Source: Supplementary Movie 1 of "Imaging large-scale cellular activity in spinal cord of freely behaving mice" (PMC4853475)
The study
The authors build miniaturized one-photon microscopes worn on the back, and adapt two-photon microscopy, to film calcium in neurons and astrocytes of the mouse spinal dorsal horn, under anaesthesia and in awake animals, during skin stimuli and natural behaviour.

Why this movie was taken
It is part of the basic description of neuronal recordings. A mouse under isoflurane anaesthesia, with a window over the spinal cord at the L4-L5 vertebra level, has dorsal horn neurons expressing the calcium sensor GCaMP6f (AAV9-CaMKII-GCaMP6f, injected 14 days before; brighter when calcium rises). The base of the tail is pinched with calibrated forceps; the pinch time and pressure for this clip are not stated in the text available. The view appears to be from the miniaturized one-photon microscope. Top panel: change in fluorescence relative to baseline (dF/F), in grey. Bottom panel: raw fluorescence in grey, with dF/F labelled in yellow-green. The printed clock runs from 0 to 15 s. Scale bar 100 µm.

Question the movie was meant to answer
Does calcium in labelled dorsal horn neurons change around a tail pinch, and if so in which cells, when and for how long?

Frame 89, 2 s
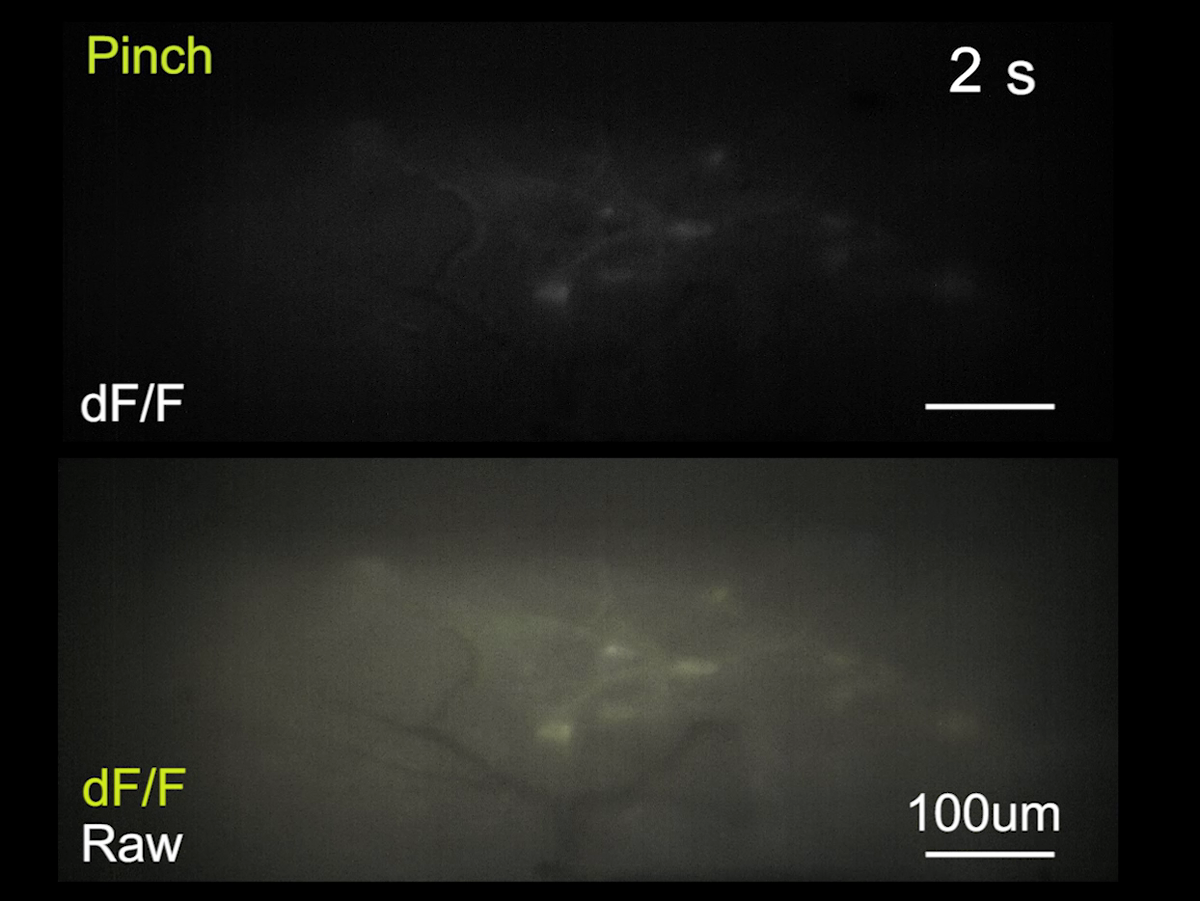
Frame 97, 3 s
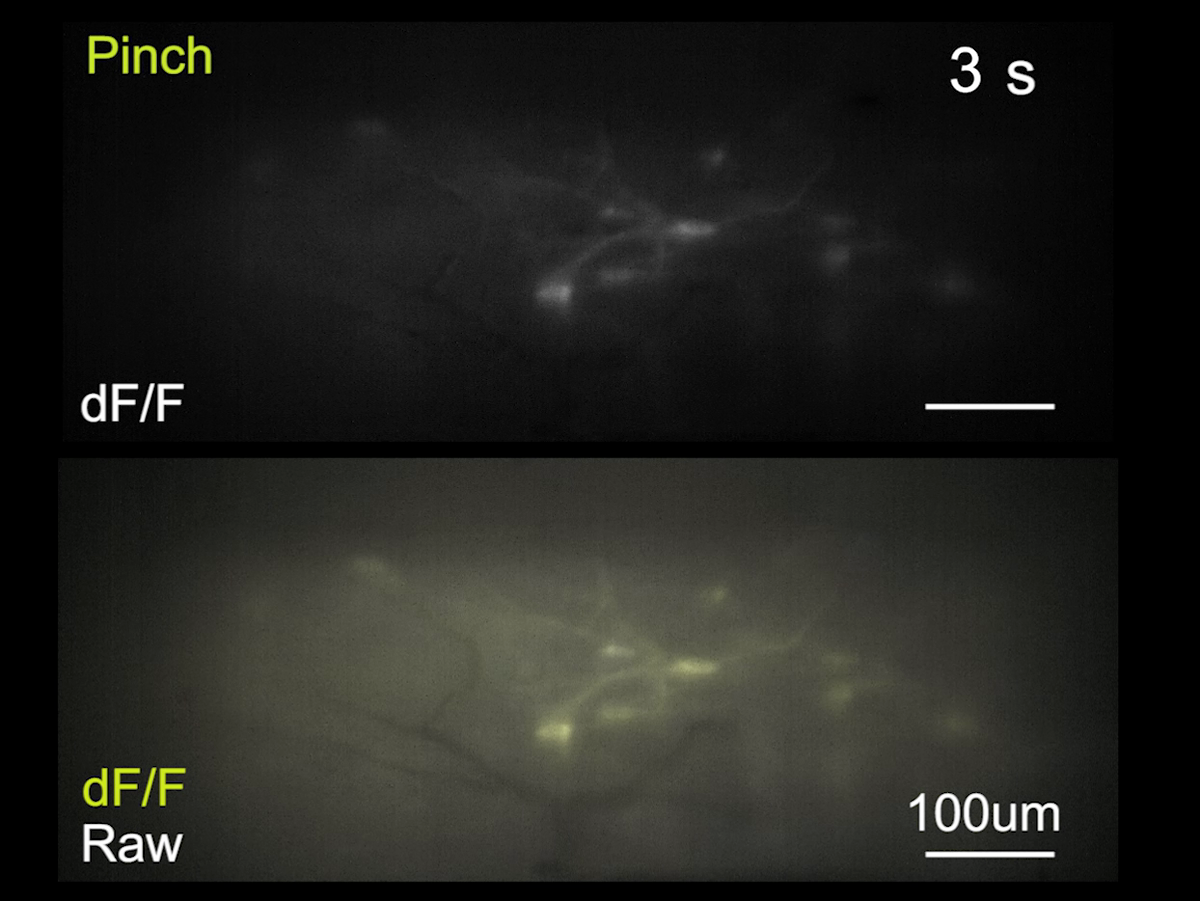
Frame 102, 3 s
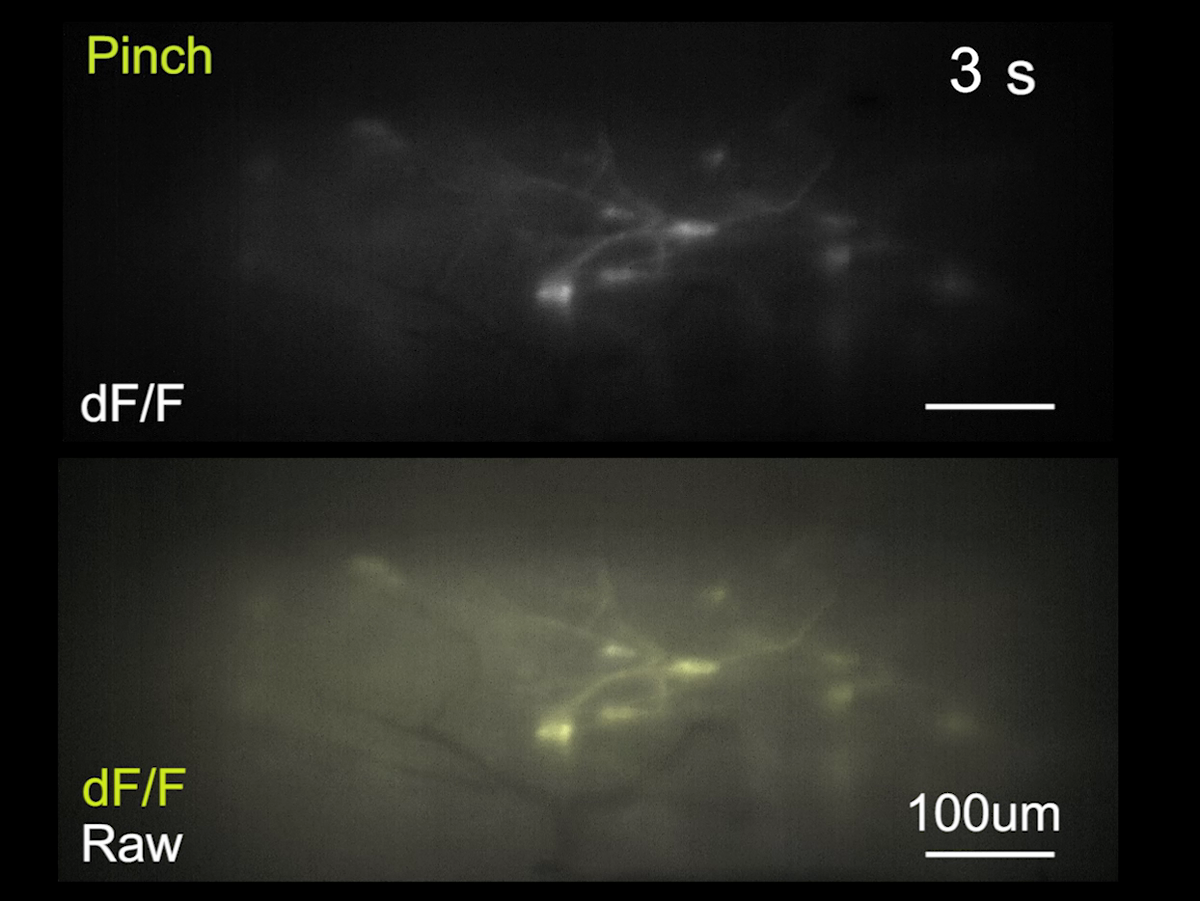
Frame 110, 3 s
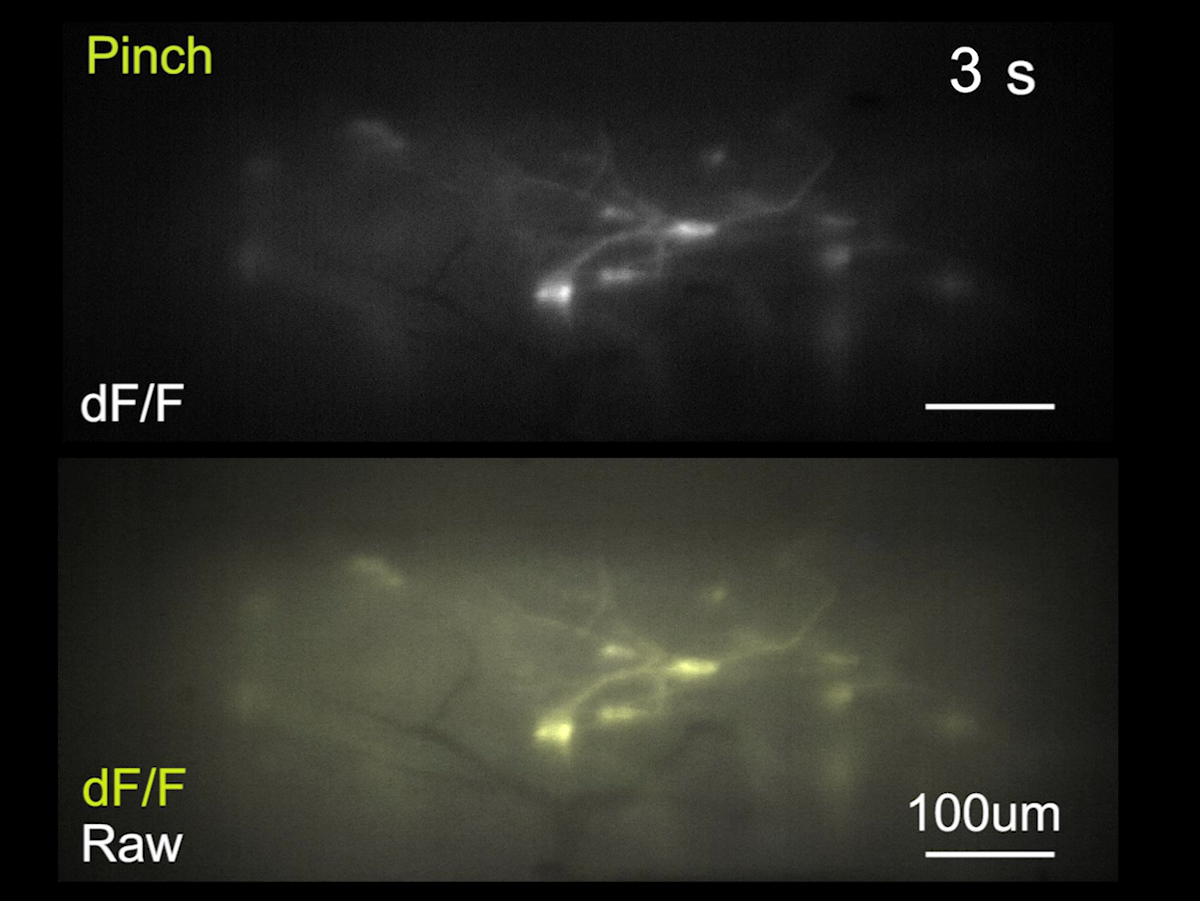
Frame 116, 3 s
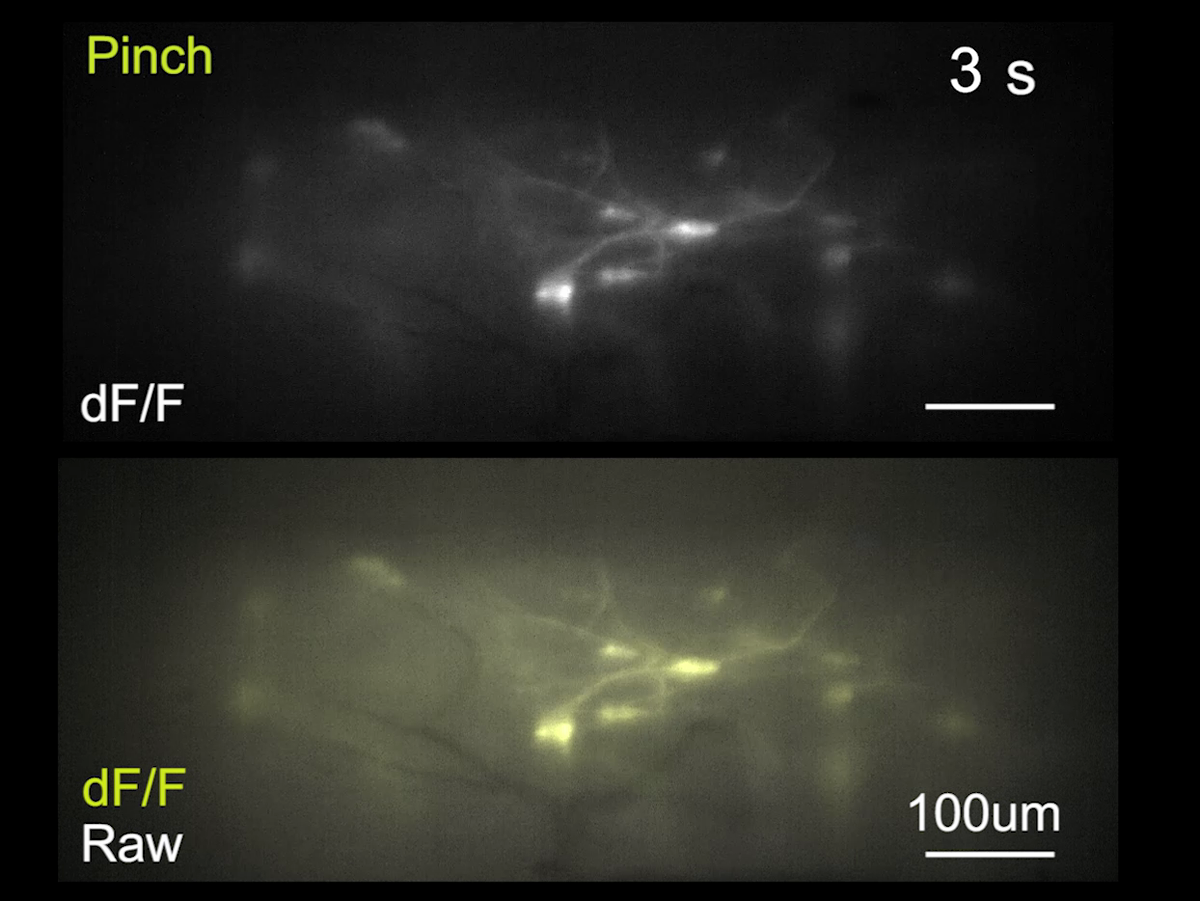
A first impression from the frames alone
Neighbouring neurons swap rank during one pinch: one ramps for about 3 s while the cell below peaks early and sags. Seen: at 3 s the branch-point cell is the weakest of the three core cells. By 6 to 8 s it is clipped and keeps the largest saturated core after the label ends, while the cell below has lost some of its peak. They lie within about 100 µm of each other, so a uniform change in focus, light or afferent drive does not easily give opposite trends. Established: dorsal horn neurons include adapting, tonic and delayed-firing types. Inference: the ramp could be temporal summation through NMDA or neuropeptide receptors, fading inhibition, or recurrent excitation, so that different cells encode pinch onset and pinch duration. Clipping and a sustained tissue shift after about 5 s limit certainty, and the sensor's nonlinearity could exaggerate a ramp.

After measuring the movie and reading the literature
Neighbouring spinal neurons differ during one pinch
During one six-second tail pinch in an anaesthetised mouse, one of seven measured spots, a spinal neuron, kept brightening until release while a neighbour about 65 µm away brightened at once and then faded; this was seen in a single trial, its cause is untested, and the paper already notes that pinch-responsive neurons can differ in time course.

Dorsal horn neurons must report that a noxious pinch has begun and that it continues. The finding claims that in one tail pinch a resting-bright neuron (BP) ramps while the cell below (LOW) peaks early and sags. The tests that would settle what this means, repeats in the same cells, a pressure trace and varied duration, cannot be run here: this is one trial in one animal, and neither other movie tests it.

The rank change is real in the pixels. The dF/F panel saturates, but the blue channel of the overlay barely does and tracks the unclipped signal. Minus local background, BP goes 25, 53, 70, 88 at frames 130, 170, 200, 258; LOW goes 57, 58, 57, 47. Their dF/F ratio moves from 0.50 to 1.35 by pinch end. Of seven measured spots, BP alone is still at maximum at release; six are past their peak. The elongated cell (EL) is intermediate, and BP overtakes it during the pinch only after background subtraction.

Some measurements go against a clean reading. Small image shifts span frames 145-255, and BP's step near frame 150-160 coincides with their start; image noise also rises. Yet the ratio climbs steadily afterwards and stays high, 1.49 at frame 268, when the shifts have ended, so motion is an unlikely whole cause.

What the cells receive is less clear than their brightness. Undoing calcium decay with a linear sensor gives BP an increasing drive; assuming a steep sensor, BP's drive does not increase at all. LOW's estimated drive falls to 0.21-0.31 of its start in all four versions. The safest statement is that LOW adapts and BP adapts less. Temporal summation, NMDA or neuropeptide receptors and fading inhibition are untested, and the hand-held pincher could have shifted.

The paper covers much of the idea. Fig. 3b shows this field and Fig. 3c plots repeated trials of one ROI, apparently EL. Supplementary Fig. 6 shows two pinch neurons with 'distinct average response amplitude and kinetics'; neuron ii changes shape between days, a warning against fixed types. Supplementary Figs 3-5 add no traces of neighbours. Elsewhere, lamina I neurons divide into simple transducers and cells with late, network-driven discharge.

Verdict: the observation stands for one pair of cells; the onset-versus-duration interpretation is only partly supported. What is new is a rank exchange within one pinch, a modest example of known diversity. Repeated pinches with recorded pressure would show whether it belongs to the cells.

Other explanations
1. Integration plus sensor nonlinearity makes BP's ramp from a steady or mildly falling drive (about 50% as the cause of the ramp's shape). For: the Hill 2.3 version in a check. Against as a full explanation: it does not give LOW's stronger decline; fitted decay constants of BP and LOW are similar (58 and 64 frames; 68 and 71).
2. Shifting grip or pressure acting on cells of different threshold or receptive field (about 40% as contributor). For: hand-held pincher, no pressure trace, varied thresholds in Fig. 3g, partly shared drive bumps near frames 155, 200 and 245. Against: a pure gain change of one shared drive would not send the cells in opposite directions. Not excluded.
3. Motion or focus (about 10%). For: shifts begin at about frame 145, with BP's step and a noise increase. Against: the ratio keeps climbing smoothly, 0.73 at frame 160, 0.96 at 190, 1.18 at 230, 1.40 at 256, and does not reverse when the shift ends, 1.49 at 268. Axial focus was not measured directly.
4. Display clipping: excluded as the cause.
5. Neuropil or EL's dendrite in BP's mask: it would inflate early BP, hence hide the late rise; but it makes the size of the ramp uncertain, 4.48-fold with subtraction and 2.27-fold without.
6. One-trial fluctuation rather than cell identity (about 50%). Trial variation is large in Fig. 3c and Supp. Fig. 6. Untestable here.

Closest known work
Nearest: PMC4853475, the source (keyword passages, Figs 1, 3, 4, Supp. Figs 3-6 opened). Same preparation, distinct pinch kinetics of two cells in one field. Left as new: opposite trends and a rank exchange within one pinch, in one pair, one trial.
PMC6917718 (opened, passages): low-output lamina I neurons as simple transducers, high-output ones with network-driven late discharge lasting seconds. Differs: ex vivo root stimulation, projection cells.
PMC5214752 (opened, passages): 48 of 61 lamina I cells time-locked to von Frey, about one fifth with afterdischarge. Differs: diversity after, not during, the stimulus.
PMC4123881 (opened, passages): 3 s pinch, 'some differences in the decay kinetics' between responsive neurons. Differs: slow FRET sensor, no within-pinch analysis seen.
PMC8374708 (opened, passages): cold responses adapt, noxious heat responses are maintained. Differs: temperature, projection neurons.
PMC10030868 (opened, passages): tail pinch in Tac1 neurons, latency 0.54 s, population transient longer than single-ROI ones (3.29 versus 2.20 s). Differs: no neighbour comparison within a long pinch seen.
PMC7303281 and PMC9440908: abstracts only.

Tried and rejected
My first reading, that BP gets a delayed, increasing drive, was dropped: it fails under a Hill 2.3 sensor and is weak without neuropil subtraction. The earlier argument that similar decay constants exclude integration was also weakened, because with Hill 2.3 the fitted calcium constants lengthen to about 130-150 frames. The first mask set was misplaced for several cells and redone; a check failed on an array size. Early BP centroids were not used as motion evidence because dendrite biases them. Image registration is contaminated by calcium changes and was treated with caution. Movie 2 spots were redone to exclude on-screen text. Searches on maintained noxious pressure and adapting versus sustained coding gave no direct match in the openly licensed set.

